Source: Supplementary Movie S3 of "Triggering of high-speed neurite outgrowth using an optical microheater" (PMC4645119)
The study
The authors focus a 1,455-nm infrared laser, which water absorbs strongly, near rat hippocampal neurons in culture to make a small, steep temperature gradient, and test whether and how this affects neurites.

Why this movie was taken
It is part of the basic description of neurons under local heating, with attention to the growth cone (the neurite tip). Transmitted-light images of a living neuron, single panel, no fluorescent marker; uneven background was subtracted. No drug treatment is mentioned. Neurons were usually filmed 12-24 h after plating; the age of this one is not stated. Starting temperature 36 °C, laser power 11 mW (about 5 °C rise at cells in similar experiments). A yellow circle marks the heat source. The printed clock runs from -60 s to 183 s, about 1 s per frame; 0 s is taken as laser on. Heating lasted 60 s in most of the paper's experiments, but its duration is not stated for this movie. Scale bar 10 µm.

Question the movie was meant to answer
What do the growth cone and neurites look like before, during and after local heating, and does anything differ between these periods?

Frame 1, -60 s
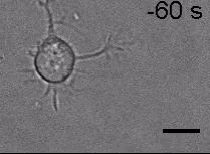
This young hippocampal neuron is still building its first processes, and the experiment asks whether brief, local warmth changes how they grow. Its rounded cell body, about 10 µm across, bears a neurite that leaves the field, a slightly curved neurite roughly 10 µm long on the side, and a short, thin process below. Fine, filopodia-like projections fringe the cell body, and the side neurite ends in a small growth cone with a few splayed, finger-like extensions. This looks like an early stage, before an axon can be told apart, although the cell's age is not given.

In neurons generally, bundled microtubules support the neurite shaft, while actin assembly pushes filopodia outward and myosin-driven retrograde flow draws actin back. The tip advances when assembly and adhesion outpace withdrawal, and microtubules follow. Polymerisation, motor activity and calcium handling all depend on temperature, so a steep gradient could shift this balance; without labels, the movie can show only the resulting shape and movement.

At -60 s the neuron is in its unheated baseline at 36 °C, and no heat-source mark is present. The smooth cell outline and continuous side neurite show no obvious blebbing or beading. One frame cannot tell whether the tip is advancing, pausing or retracting, so the coming minute provides the reference for its spontaneous movement.

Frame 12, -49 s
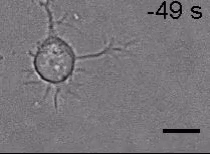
The growth cone is probing its surroundings while the neurite shaft holds its length, which is normal exploratory behaviour at 36 °C without heat. Beyond the two main fingers, a fine filopodium becomes distinct and curves outward, showing its greatest visible reach at about -53 s before appearing shorter again by -49 s. The shaft's forked end and the thicker forward finger stay almost in place, so this is filopodial movement rather than net neurite advance.

Actin polymerising at the filopodial tip, opposed by retrograde flow, probably contributes. However, the visible end shifts by a few micrometres within about 5 s, faster than filopodia usually grow, so some of the change is probably a flexible filopodium swinging into and out of focus. Filopodia around the lower cell body also look sharper, which a small focus change could explain equally well. This rapid searching sets the baseline: similar movement after laser onset would not by itself show a heat response.

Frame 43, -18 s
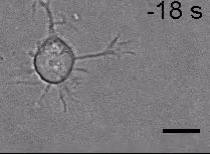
Still unheated, the growth cone is remodelling its filopodia without carrying the neurite forward. By -39 s it has spread into several well-separated fingers. A straight lower filopodium then stands out at -23 s and looks shorter and curved by -18 s, while the finger nearest the fork persists. The shaft straightens slightly, but the fork and the overall reach change little, so the tip is turning over its protrusions in place. Actin assembly and retrograde flow probably drive this, with base pivoting and focus adding to the apparent length changes.

The cell body's filopodia are just as restless. Several fan out from its underside around -44 to -34 s, and the longest swings sideways, its tip moving 2-3 µm by -18 s. That sweep suggests its tip is not firmly anchored, and that the "short, thin process" I described earlier is more likely a long filopodium than an early neurite. On the side opposite the neurite, another filopodium gains about 4 µm of visible length over the half minute, roughly 0.1 µm/s, and one beneath the soma now reaches a small stationary particle. Splaying, sweeping, shortening and steady lengthening of single filopodia therefore all belong to the baseline; a heat effect would have to be more widespread than this, or move the neurite itself.

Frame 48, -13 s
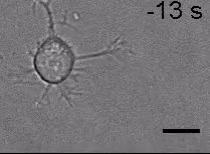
Still without heat, the neuron keeps rearranging its filopodia while the side neurite's shaft and fork hold their place. The growth cone's lower filopodium bends downward near its end by about -16 s, then breaks up into a short, kinked remnant by -13 s, while the two upper fingers persist close together. Buckling as actin is drawn rearward could produce that kink, although tilting out of focus would look similar.

Beneath the cell body, the long filopodium's curved end gives way to two tips around -16 s, then to a straighter projection ending nearly 3 µm to the side. This fits a loosely attached filopodium swinging, but a neighbouring one coming into view is also possible.

The neurite that leaves the field carries a forked side filopodium that has been there since the start of the film. Its long, thin branch curves to a point roughly 10 µm from the shaft and stays in place, while its short branch curls and then straightens within a few seconds. Exploration therefore extends along neurite shafts as well as at the tip, and branches of one filopodium can move independently.

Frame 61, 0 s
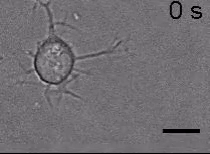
The neuron reaches the end of its unheated minute with its filopodia rearranged but no clear net neurite growth. No heat-source mark is visible yet at 0 s, so nothing here can be credited to warming. The growth cone becomes more compact: its lower, kinked filopodium fades by about -6 s to a few faint traces, and one of the two closely spaced upper fingers darkens until it dominates by 0 s, with the other still visible as a thin line beside it. Filopodial withdrawal could explain this, as could some fingers leaving focus. The shaft and fork hold their place, probably supported by microtubules and adhesion.

Under the cell body, a filopodium that ended near a small stationary particle at -13 s appears swung aside by about -6 s, its tip roughly 4 µm away. Release of a weak attachment would fit, although a neighbouring filopodium may have replaced it in view. On the departing neurite, the side filopodium's short branch fades while its long branch darkens toward its base and now forms a continuous curve of about 9 µm. Withdrawal of one branch while the other is kept is ordinary filopodial turnover.

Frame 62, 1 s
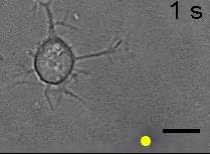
Local heating has now begun, but the neuron shows no clear response within this first second. The heat-source mark appears in open medium, roughly 20 µm from the nearest filopodium under the cell body and about 27 µm from the growth cone. Heat spreads through water over such distances in milliseconds, so the cell is probably already in the gradient, with its side facing the source warmest. The actual rise at each process is not measured here.

The side neurite keeps its length and fork, its dominant finger still points away from the source, and the cell outline stays smooth, without blebbing or abrupt contraction. Filopodia on the far side of the cell body look slightly more curved and distinct, within the baseline variation; warmed water can also shift focus slightly. Warming can change actin, motor and calcium-handling rates at once, but net neurite growth would need longer to become visible.

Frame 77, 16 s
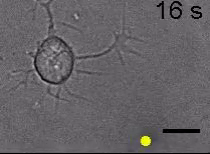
Within 16 s of warming, the side neurite begins to advance as well as explore. Its growth cone splays extra fingers within about 3-5 s; from 11 s its hub forms near the former tip of the dominant finger, and the shaft curves to meet it. The branching region has moved forward by roughly 4 µm, which baseline splaying did not achieve. By 16 s several filopodia radiate from it, the longest reaching almost 9 µm.

Probably, faster actin assembly extends or stabilises the filopodia, while microtubules and cytoplasm enter the old finger and convert it into shaft. Part of the finger already existed, so little of that distance need be new polymer. The hub ends up about 2 µm farther from the heat source than the fork was, arguing against simple attraction to warmth.

Beside the neurite, a cell-body filopodium straightens and its visible length grows from about 4 to 9 µm, roughly 0.3 µm/s. Small particles beside the cell keep the same contrast through laser onset, so a general focus shift is an unlikely explanation, and it would not bend the shaft or displace the hub. Spontaneous advance remains possible in this single cell.

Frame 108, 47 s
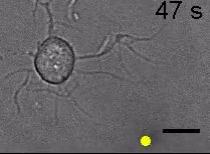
With the heat still on, the neuron is now lengthening its filopodia rather than pushing the neurite forward. The growth-cone hub has thickened and darkened but stayed in place, so the shift I called an advance at 16 s looks like a single step, not sustained growth. The leading finger makes the largest gain: it lengthens to a bend about 8 µm from the hub, and from about 39 to 47 s a thin distal segment of 5-6 µm runs on beyond the bend, doubling its reach to nearly 14 µm. The lower forward filopodium grows from about 9 to 12 µm, and the one on the cell body beside the neurite from 9 to 14 µm. These last two gain 0.1-0.2 µm/s, plausible for warmed actin assembly outpacing retrograde flow. The distal segment gains about 0.6 µm/s, so some of it may already have existed out of view.

The finger that stood on the hub's flank away from the source at 16 s instead folds back along the shaft, probably unattached and swept rearward; its bright contrast suggests it is raised out of focus. Beneath the cell body, bending filopodia meet, and by about 27 s a continuous curved line joins them, later reaching filopodia on the far side. It may be a thin lamella's edge or filopodia sticking together. The soma's outline has also widened by about 6% in area since before heating, which suggests slight spreading.

Filopodia also lengthen on the side away from the source, which suggests general stimulation rather than steering, though spontaneous growth cannot be excluded.

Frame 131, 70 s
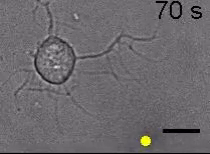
The neuron has moved from lengthening its filopodia to rearranging them, with no net neurite advance. The finger folded along the shaft swings across to its other side: its bright contrast passes over the shaft at about 51 s, and by 58 s it points away as a dark filopodium about 8 µm long. That supports a flexible, raised finger settling toward the focal plane, so its earlier shortening was probably mostly tilting rather than disassembly.

By 62 s this finger crosses the filopodium from the cell body, and by 70 s the two share a kinked path, perhaps adhering to or pulling on each other. The lower forward filopodium gains only about 2 µm after 51 s, suggesting that assembly and rearward flow are nearer balance, and develops a stationary dark swelling near its base. The hub slims as the shaft bend smooths, consistent with consolidation or tension.

On the opposite side of the soma, a long filopodium loses its outer 5 µm between about 58 and 63 s. The outer part thins and breaks up, leaving one dark spot that stays fixed while the stump holds back. A membrane remnant glued to the substrate during withdrawal would fit, so protrusions are being lost even under warmth.

The heat mark persists at 70 s, so if it tracks the laser, this slowdown is not caused by cooling.

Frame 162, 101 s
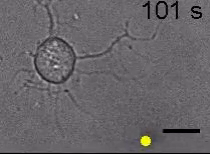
With the heat mark still present, the side neurite resumes a slow advance, so my "single step" description at 47 s was too narrow. The hub creeps forward about 1.5 µm in 31 s, while the bend in the leading finger and the dark swelling on the lower filopodium hold their places. The bend may be an adhesion against which the hub is pulled forward, with shaft material probably following.

The hub also sprouts a filopodium: a stub at about 73-75 s, initially in line with the shaft, that swings upright and reaches 3.5-4 µm by 96-99 s. The leading finger's distal segment, already present by 47 s, becomes darker and thicker from about 73 s, perhaps as it gains actin or cytoplasm or settles into focus; its outgrowth happened earlier. Both point away from the source.

Meanwhile the outer part of the lower filopodium grows fainter but can still be traced, and the finger crossing the cell-body filopodium remains as a thin line, the shared kink intact. On the opposite side of the soma, the filopodium that shortened around 60 s shortens again, leaving a second dark spot near its former end by 101 s. Protrusion is being redistributed, not uniformly increased.

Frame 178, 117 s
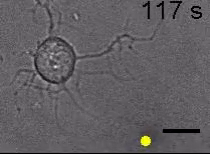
With the heat mark still present, the neuron pauses the neurite's slow advance and redistributes its protrusions again. The hub's upright filopodium loses its dark inner part from about 106 s, leaving a faint thin line, and by 117 s the hub has flattened into a low arch without moving forward. Withdrawal of actin or cytoplasm into the hub could explain both changes. The leading finger keeps its reach while its bend stays sharp, supporting a held adhesion there.

Just behind the hub, a thin filopodium hanging below the shaft darkens along its upper 4 µm from about 109 s. It occupies the place of one that has descended from the hub since early in heating, so this is probably an old filopodium becoming denser or flatter, not a new sprout. The stationary swelling now has a visible link to the hub.

Beneath the cell body, the line joining the filopodia, already continuous since about 27 s, persists while the dark spot at its heat-facing end disperses. The soma's lower border is losing contrast although its outline has not shrunk and the particles nearby look unchanged. That argues against a general focus shift and would fit the cell body flattening slightly at its margin, though the movie cannot show its height.

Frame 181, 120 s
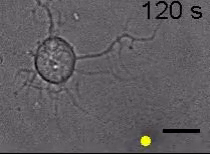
The neuron holds its neurite in place under the continuing heat mark: the hub's arch, the leading finger's kink and the dark swelling all keep their positions, consistent with stable adhesions over these three seconds. The thin filopodium below the shaft changes only in contrast. Behind it, the fine curved finger still runs toward the kink in the cell-body filopodium, so that contact has lasted close to a minute.

Beneath the soma, the two filopodia on the side facing the heat source seem to gain and lose up to about 2 µm at their faint outer ends from one second to the next. Real withdrawal would proceed in one direction, so these flickers lie at the limit of what can be seen and show no net retraction. The line between the filopodia keeps its scalloped course. Nothing indicates a new heat response.

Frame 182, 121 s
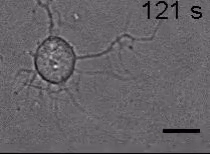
Local heating has apparently just stopped: the heat-source mark is gone at 121 s, implying about 120 s of warming rather than the usual 60 s. The dissolved heat should spread away within a fraction of a second over these distances, so the neuron is probably already back near 36 °C, although temperature is not measured here.

The neuron shows no clear response in this first second. The hub keeps its arch, the leading finger its kink, and the dark swelling its place, so whatever adhesions and cytoskeleton hold them do not collapse when warming ends. The cell body remains smooth, without blebbing or contraction.

Some filopodia beneath the soma look fainter, as does the swelling's link to the hub, but this is within earlier focus variation. Cooling should slow actin assembly and motors almost at once, yet any net withdrawal would take seconds to show. The coming minute is therefore the real test of whether the neurite's gain outlasts the heat.

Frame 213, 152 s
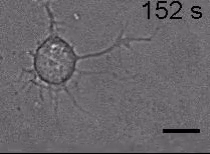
In the half minute after the heat mark disappears, the neuron neither collapses nor keeps advancing; it rebuilds its growth cone around a neurite that keeps most of its gain. From about 131 s the hub's arch thins and flattens while a small pale patch spreads at its base, probably a thin lamella, leaving the leading finger almost in line with the shaft. Tension pulling out slack could explain the straightening, and the branching zone now lies 1-2 µm behind the arch's former crown. The kink shifts by only about 0.5 µm, so its adhesion probably holds.

The dark swelling loses its compact form by 131-136 s and gives way to a short finger, perhaps as its contents spread or return to the hub. From about 142 s an upright filopodium emerges, reaching 3-4 µm by 150 s, so actin assembly evidently continues without added heat. The leading finger's distal segment thins to a faint, beaded line, through withdrawal or defocus.

The soma's lower border fades steadily while its outline stays about 8% larger in area than before heating and nearby particles keep their contrast. This would fit a cell body that goes on flattening after the warmth ends; the tapering into the departing neurite might reflect tension there. Cooling may have reduced forward growth, but similar pauses occurred during heating.

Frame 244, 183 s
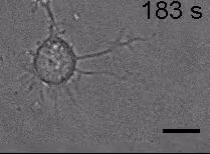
Over the rest of this unheated minute, the neuron keeps most of the neurite's gain but loses much of its filopodial fringe around the soma. Beneath the cell body, traceable filopodial length falls from roughly 34 to 12 µm by 178 s, and the joining line between those filopodia breaks up. Withdrawal is the simplest reading, because nearby particles keep their contrast; lifting off the substrate could add to it. The soma's border also stays faint and its outline broad.

The growth cone fares better: its traceable length hardly changes, and it turns over filopodia without sustained advance or collapse. The shaft straightens and the hub shifts about 1 µm sideways, as expected if tension removes slack. The leading finger's kink moves no more than about 0.5 µm, although its dark line thins. The upright filopodium fades by about 162 s, but a similar one stands at nearly the same place from about 168 s and is still there at 183 s; the short finger on the hub's opposite side also remains. The distal segment is clear again at 157 s, so its fading at 152 s was probably defocus. Beside the neurite, the long soma filopodium darkens near its base, perhaps through thickening or better focus.

Cooling thus does not visibly reverse the neurite's gain within a minute, whereas the soma's filopodia do not keep theirs; one spontaneously active neuron cannot prove that heat caused either.

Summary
A young hippocampal neuron explores with filopodia, whose length generally reflects actin assembly against retrograde flow, while microtubules and adhesions consolidate the neurite behind them. From -60 to 0 s at 36 °C, this neuron splayed, swung, withdrew and sometimes lengthened filopodia, but its side neurite made no clear net advance.

After the heat mark appeared at 1 s, the growth cone splayed fingers within 3-5 s. By 16 s its branching hub had moved about 4 µm forward, probably as shaft material entered an existing finger. Filopodia then lengthened until about 50 s, including those on the far side of the soma, and the leading finger roughly doubled its reach. Growth slowed afterwards despite continued heating: one far-side filopodium withdrew at about 60 s, leaving a fixed spot, and the hub crept about 1.5 µm by 101 s, then paused. The soma's outline widened by 6-8%, probably by slight spreading.

The mark disappeared at 121 s. The shaft then straightened, probably under tension, and filopodial turnover continued. By 183 s the neurite kept most of its gain, while many soma filopodia were shorter or lost from view. Without labels, the molecular steps remain inferred.

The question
The movie answers this partly. Before heating (-60 to 0 s), the growth cone turned over filopodia around a nearly fixed fork. During heating (1-120 s), it advanced in steps and filopodia reached farther around the cell: traceable process length outside the soma rose from about 54 µm before heating to about 72 µm at 20-50 s and 79 µm at 50-120 s. After heating (121-183 s), advance did not continue. The longer processes lasted until about 140 s, then total length fell to roughly 46 µm by 178 s. The neurite did not collapse: its dark leading end lies about 20 µm from the soma at 183 s, against about 13 µm at 0 s.

The periods differ. Small particles beside the cell kept their contrast throughout, so a general focus shift is an unlikely cause. This neuron has no sham control, but another movie of the study shows long processes growing during heating and little growth when the same cell received medium flow alone, and a second heated neuron also sprouted within about 20 s. Heat is therefore a likely, though here unproven, cause.

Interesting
1. Outgrowth went in several directions, with the neurite itself pointing away from the source, and slowed under constant heat. This looks like general stimulation, although the same laboratory describes attraction of hippocampal neurites toward such a heat source, independent of TRP channels, with a non-essential calcium contribution (PMC8921355). Limited actin or membrane supply could explain the slowing. Confidence is moderate for the pattern and low for the cause. Test: move the source around many neurons, vary heating time, and image actin and calcium, with sham heating and locked focus.

2. The leading finger's kink stayed nearly fixed while the hub crept and the shaft later straightened, and the neurite kept its gain when soma filopodia lost theirs. An adhesion could let tension turn a filopodium into lasting neurite. Confidence is moderate for anchoring and low for microtubule entry. Test: image paxillin, actin and EB3, use interference reflection microscopy, and inhibit myosin II or microtubule dynamics.

3. The long soma filopodium beside the neurite persisted after heating and looked darker near its base, while others were lost. From about 62 s it was crossed and kinked by a finger from the neurite, and that contact might have stabilised it, perhaps as a new neurite. Confidence is low. Test: label tubulin and follow it for hours against unheated neurons.

